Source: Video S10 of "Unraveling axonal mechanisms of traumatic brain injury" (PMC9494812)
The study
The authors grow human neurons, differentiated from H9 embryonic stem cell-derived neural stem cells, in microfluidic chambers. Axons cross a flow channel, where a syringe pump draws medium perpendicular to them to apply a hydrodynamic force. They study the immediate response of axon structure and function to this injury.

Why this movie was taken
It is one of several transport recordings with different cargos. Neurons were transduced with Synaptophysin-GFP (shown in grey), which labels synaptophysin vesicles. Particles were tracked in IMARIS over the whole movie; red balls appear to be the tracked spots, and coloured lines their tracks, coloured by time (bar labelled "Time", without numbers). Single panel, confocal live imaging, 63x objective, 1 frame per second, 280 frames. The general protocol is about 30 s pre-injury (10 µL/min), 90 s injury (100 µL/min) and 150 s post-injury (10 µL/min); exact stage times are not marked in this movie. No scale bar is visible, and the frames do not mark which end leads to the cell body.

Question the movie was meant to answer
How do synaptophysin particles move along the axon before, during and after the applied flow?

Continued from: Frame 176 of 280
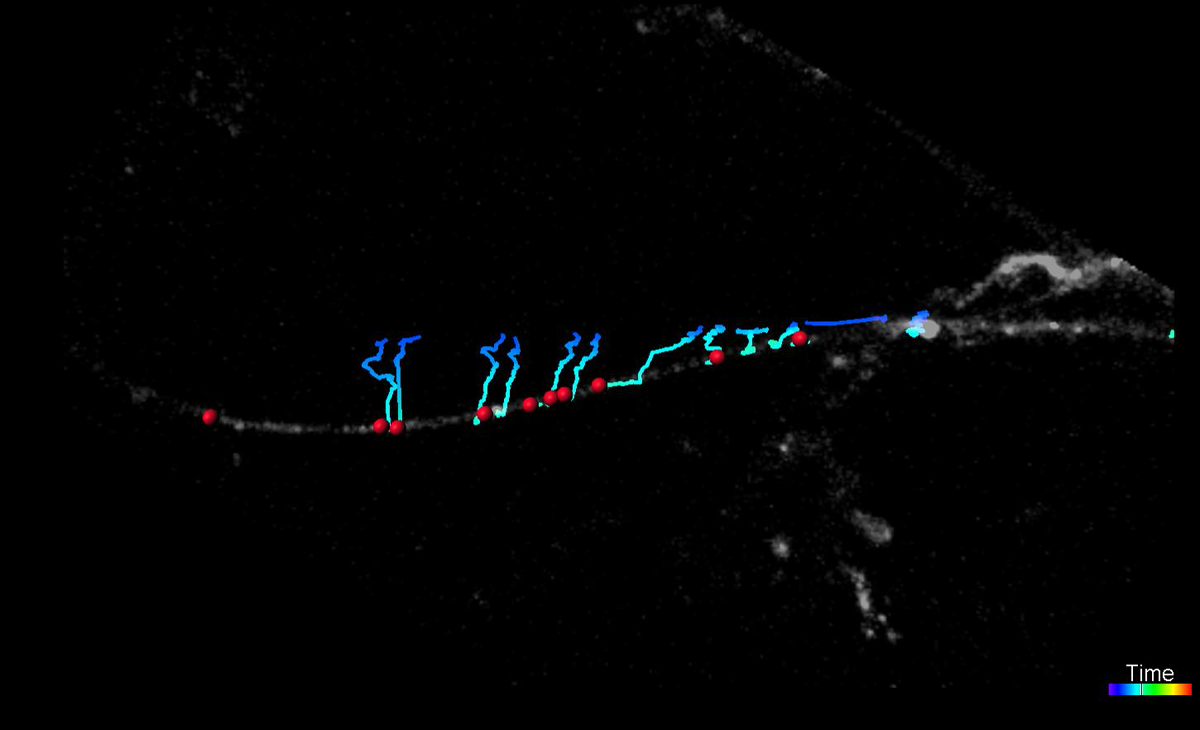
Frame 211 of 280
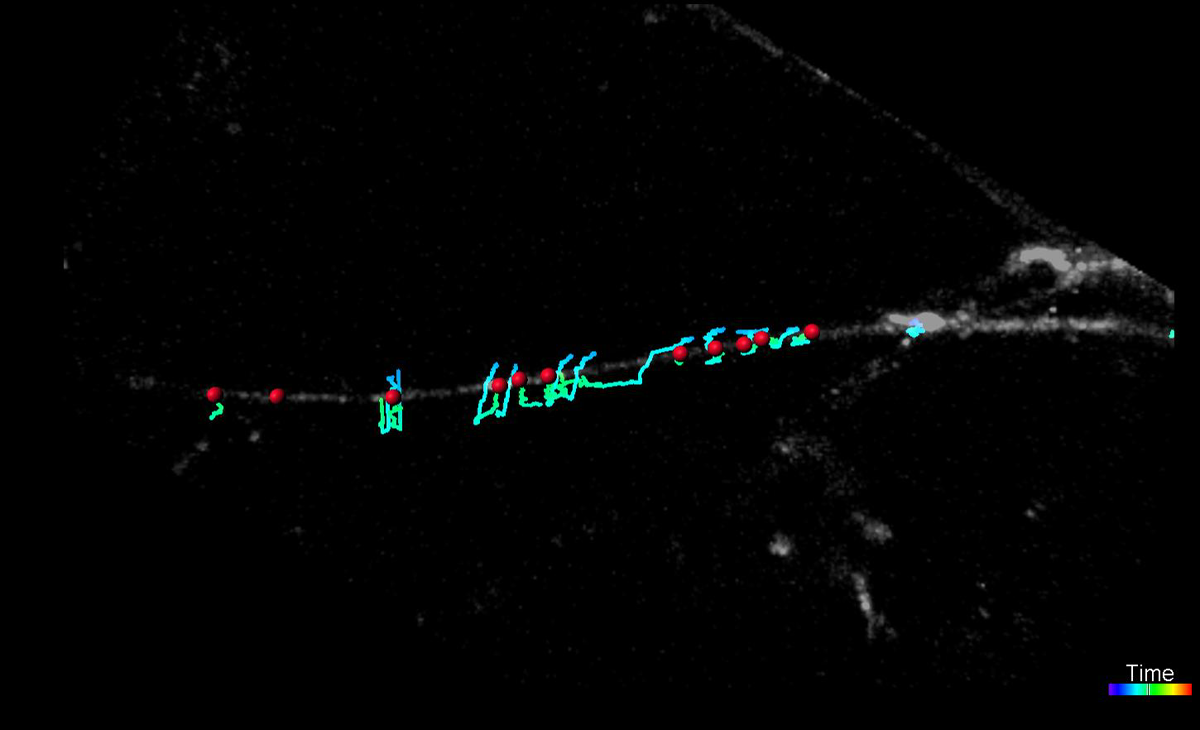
The axon is now clearly recoiling, which suggests that the sideways drag has dropped and its stretched shaft and attachments are pulling it back. The return is slow at first and quickens after about 195 s; by 211 s the sagging stretch has recovered roughly a third of its displacement, while off-axon patches hold still. The slow, partial return fits a viscoelastic axon with some lasting slack, or residual flow. The far swelling has come back from the downstream edge onto the shaft and looks elongated, consistent with falling drag on a tethered process.

Carriers of the former cluster rise with the shaft and slip back toward the far end, reversing their earlier slide; this supports passive pulling of the shaft as its cause. Against that return, the slow carrier from the start of the sag keeps moving away from the far end until about 199 s, stopping beside the midway carriers. This strengthens the case for motor-driven transport, though its track is then lost.

Parked cargo elsewhere rides the recoil, and several far carriers are marked again. No fast run has resumed. Downstream of the outermost stretch, a bright bead appears at about 200 s and lengthens into a short strand reaching toward the shaft. The labelled mass beside the far segment persists.

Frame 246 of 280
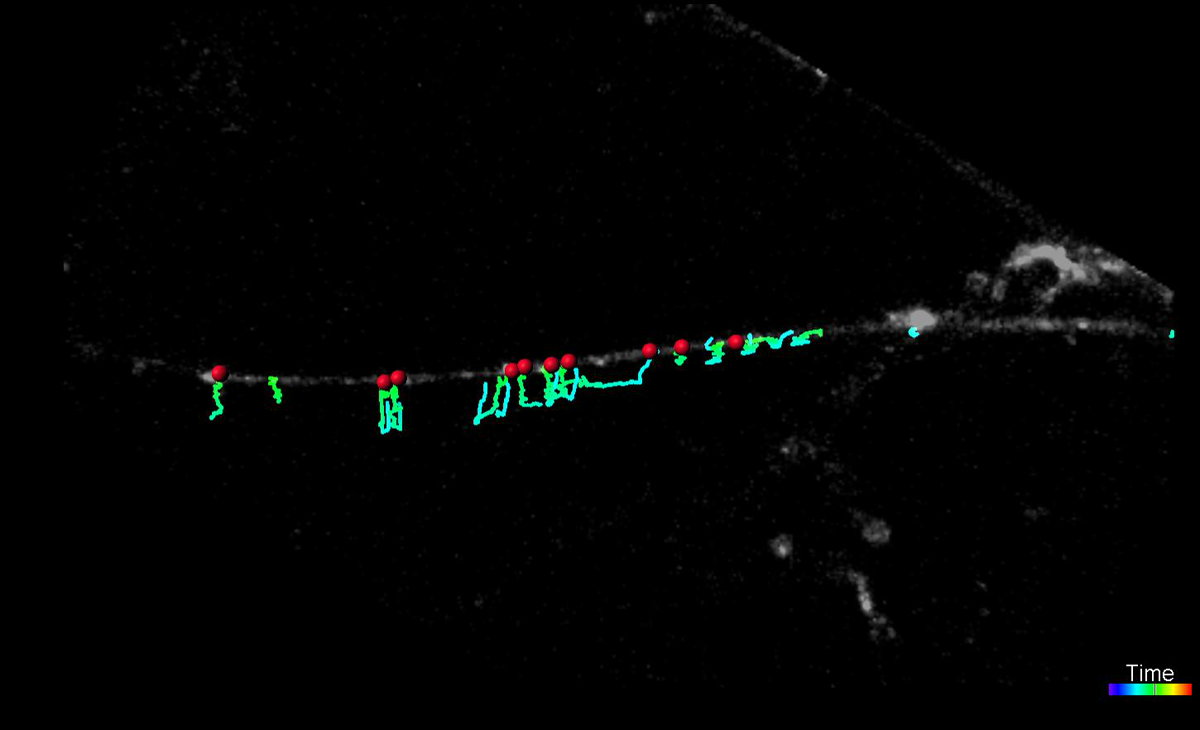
The axon keeps recoiling, but the return is slowing. The sagging stretch rises most up to about 234 s, then nearly levels off, having regained roughly half of its peak displacement while patches off the axon hold still. That fits viscoelastic relaxation toward a new, slightly slack balance, though weak residual flow could also hold it.

The bright strand downstream of the outermost stretch reaches up to the shaft and folds onto it between about 217 and 219 s, leaving a bright swelling beside the outermost carrier that stays to 246 s. It closes much faster than the shaft recoils, so it was probably pulled in by its own tension or zippered on by adhesion. A smaller hanging bead closes onto the shaft by about 228 s.

Synaptophysin carriers mostly ride the recoil and make no long run. One carrier of the former cluster creeps toward its neighbour, faster than the neighbour shifts, until about 240 s, then holds; this could be weak motor activity or uneven shaft recoil. The next pair along stays together, so that cargo remains tethered. In the mass beside the far segment, rounded hollow profiles appear from about 234 s, perhaps blebbing or vacuolating membrane. Transport has not visibly recovered its earlier speed.

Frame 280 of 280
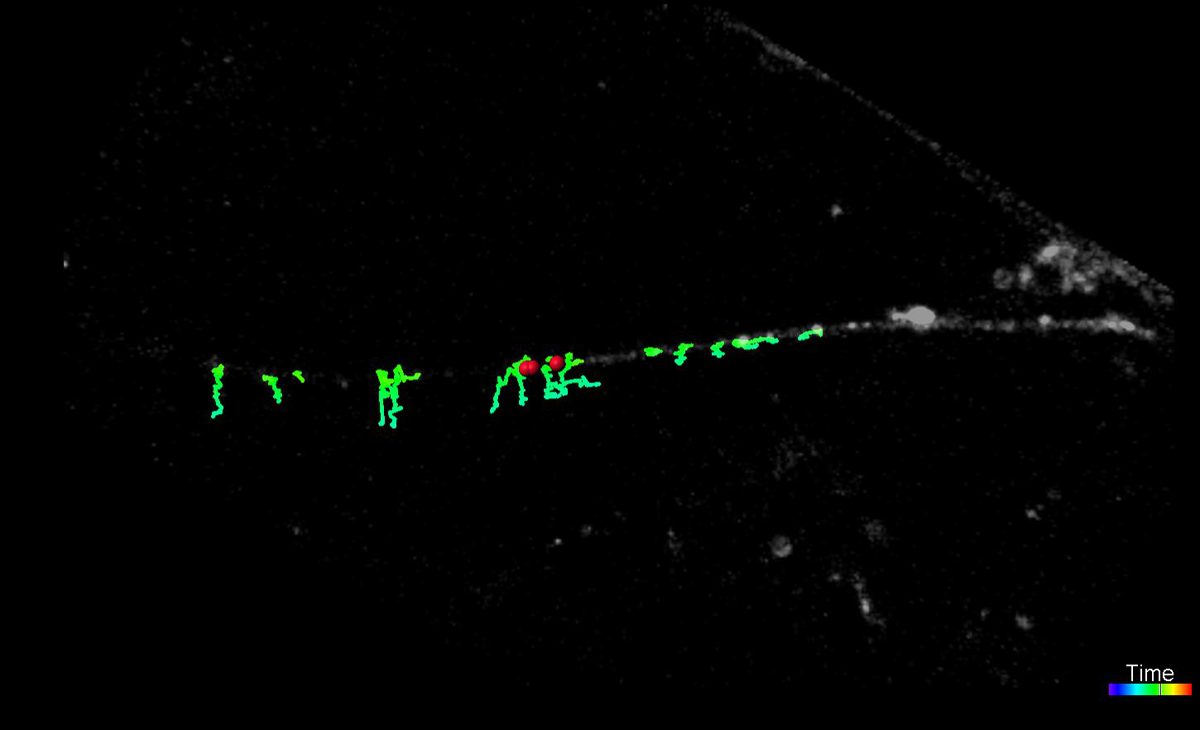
The axon's recoil ends in a sudden setback, leaving it partly bowed. Its sagging stretch keeps rising slowly until about 268 s, having regained more than half its peak displacement, then drops back within two seconds and slides a short way lengthwise toward the far end, while patches off the axon hold still. By 280 s the stretch near the former cluster is about where it was at 246 s. So abrupt a change fits a brief return of drag or a slipping attachment better than slow relaxation.

Most synaptophysin carriers simply ride this lurch. The pair between the outermost carrier and the former cluster separates modestly: its outer member slips back slightly by 268 s, and after the lurch its inner member moves farther toward the far end. Weak motor activity or uneven shaft sliding could do this. In the former cluster, two carriers' spots stay merged. No fast run resumes.

The mass beside the far segment breaks up further into rounded, hollow profiles, perhaps blebs, so that neighbouring material may be injured. From about 276 s the outer stretch almost vanishes while the far segment sharpens, the same opposite change seen earlier, so refocusing explains it better than breakage or cargo loss. One recording cannot separate lasting impairment from normal pausing.

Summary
The axon carries synaptophysin precursors along microtubules. From other neurons, kinesin-3 is known to drive anterograde runs and dynein the return, with frequent pauses (PMC7873188). Before visible bending, to about 36 s, two carriers ran in the same direction while others stayed parked. The axon began to sag at about 37 s and lurched at 63–67 s, yet long runs continued in both directions until about 83 s, so tracks and motors probably still worked under load. From 85 s onward no fast run was seen. Parked cargo rode the shaft, which lurched again at 104–107 s, gave way fastest at 146–156 s and levelled off by about 161 s. Recoil began slowly, quickened after about 195 s and regained roughly half the displacement by 246 s, before a sudden setback at 268–270 s. One carrier still travelled a long way slowly at about 141–199 s, so some motors probably stayed active. Neighbouring labelled processes folded onto the shaft, and a large labelled mass spread in beside it from about 148 s. The axon showed no convincing breakage.

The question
The movie answers this partly. Before visible bending, synaptophysin particles either run or stay parked (frames 1–36). Early bending does not stop them: opposite runs continue (frames 36–83). As the bow deepens, fast runs cease and most displacement is passive, across or along with the shaft (frames 99–176). The exception is one carrier that covers more than half the distance of the first long run beyond the cluster, but at less than a third of its average speed and in the opposite direction (frames 141–199). During recoil, carriers return with the axon, with only small independent movements besides this one (frames 176–280). Fast transport does not visibly recover. However, stage times and polarity are unmarked, few particles are tracked, focus shifts repeatedly swap which end of the axon is visible, and signal faults (frames 84, 100, 132, 143, 145, 182) interrupt the signal. The time bar is only about two-thirds used at the end, so later recovery may lie outside this clip. Force-induced impairment is therefore suggested, not proven.

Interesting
First, fast runs continued for about 45 s after the first sag and some 15 s after the first lurch, then disappeared, while one slow run persisted. A delayed signal such as calcium entry, or accumulating strain, could be slowing motors; chance pausing and poorer detection could also explain it. Confidence is low to moderate. Imaging calcium and cargo together, with calcium-free medium and no-flow controls across many axons, would test this.

Second, moving carriers passed the same parked cargo before marked bending (about 37 s) and after the lurch (about 67–70 s), and another parked particle at about 77 s. Passing is thus not a response to force; carriers may switch microtubules or detour around tethered vesicles. Confidence is moderate for passing, low for mechanism. Two-colour super-resolution imaging of cargo and microtubules could show the route.

Third, labelled side processes joined the axon. A stemmed bulb approached the far segment even before visible bending, lay on the shaft by about 120 s, was at its downstream edge by about 137 s and returned during recoil; a strand folded onto the outer stretch at 217–219 s. Drag, tension or the adhesion-driven zippering described in other axons (PMC5478281) could explain this. Bright swellings on a loaded axon may therefore sometimes be attached neighbours rather than new varicosities, although mechanical stress can induce varicosities rapidly and reversibly in cultured neurons (PMC7886671). Confidence is moderate for contact, low for adhesion. Membrane labelling in three dimensions and adhesion-blocking antibodies would distinguish these.

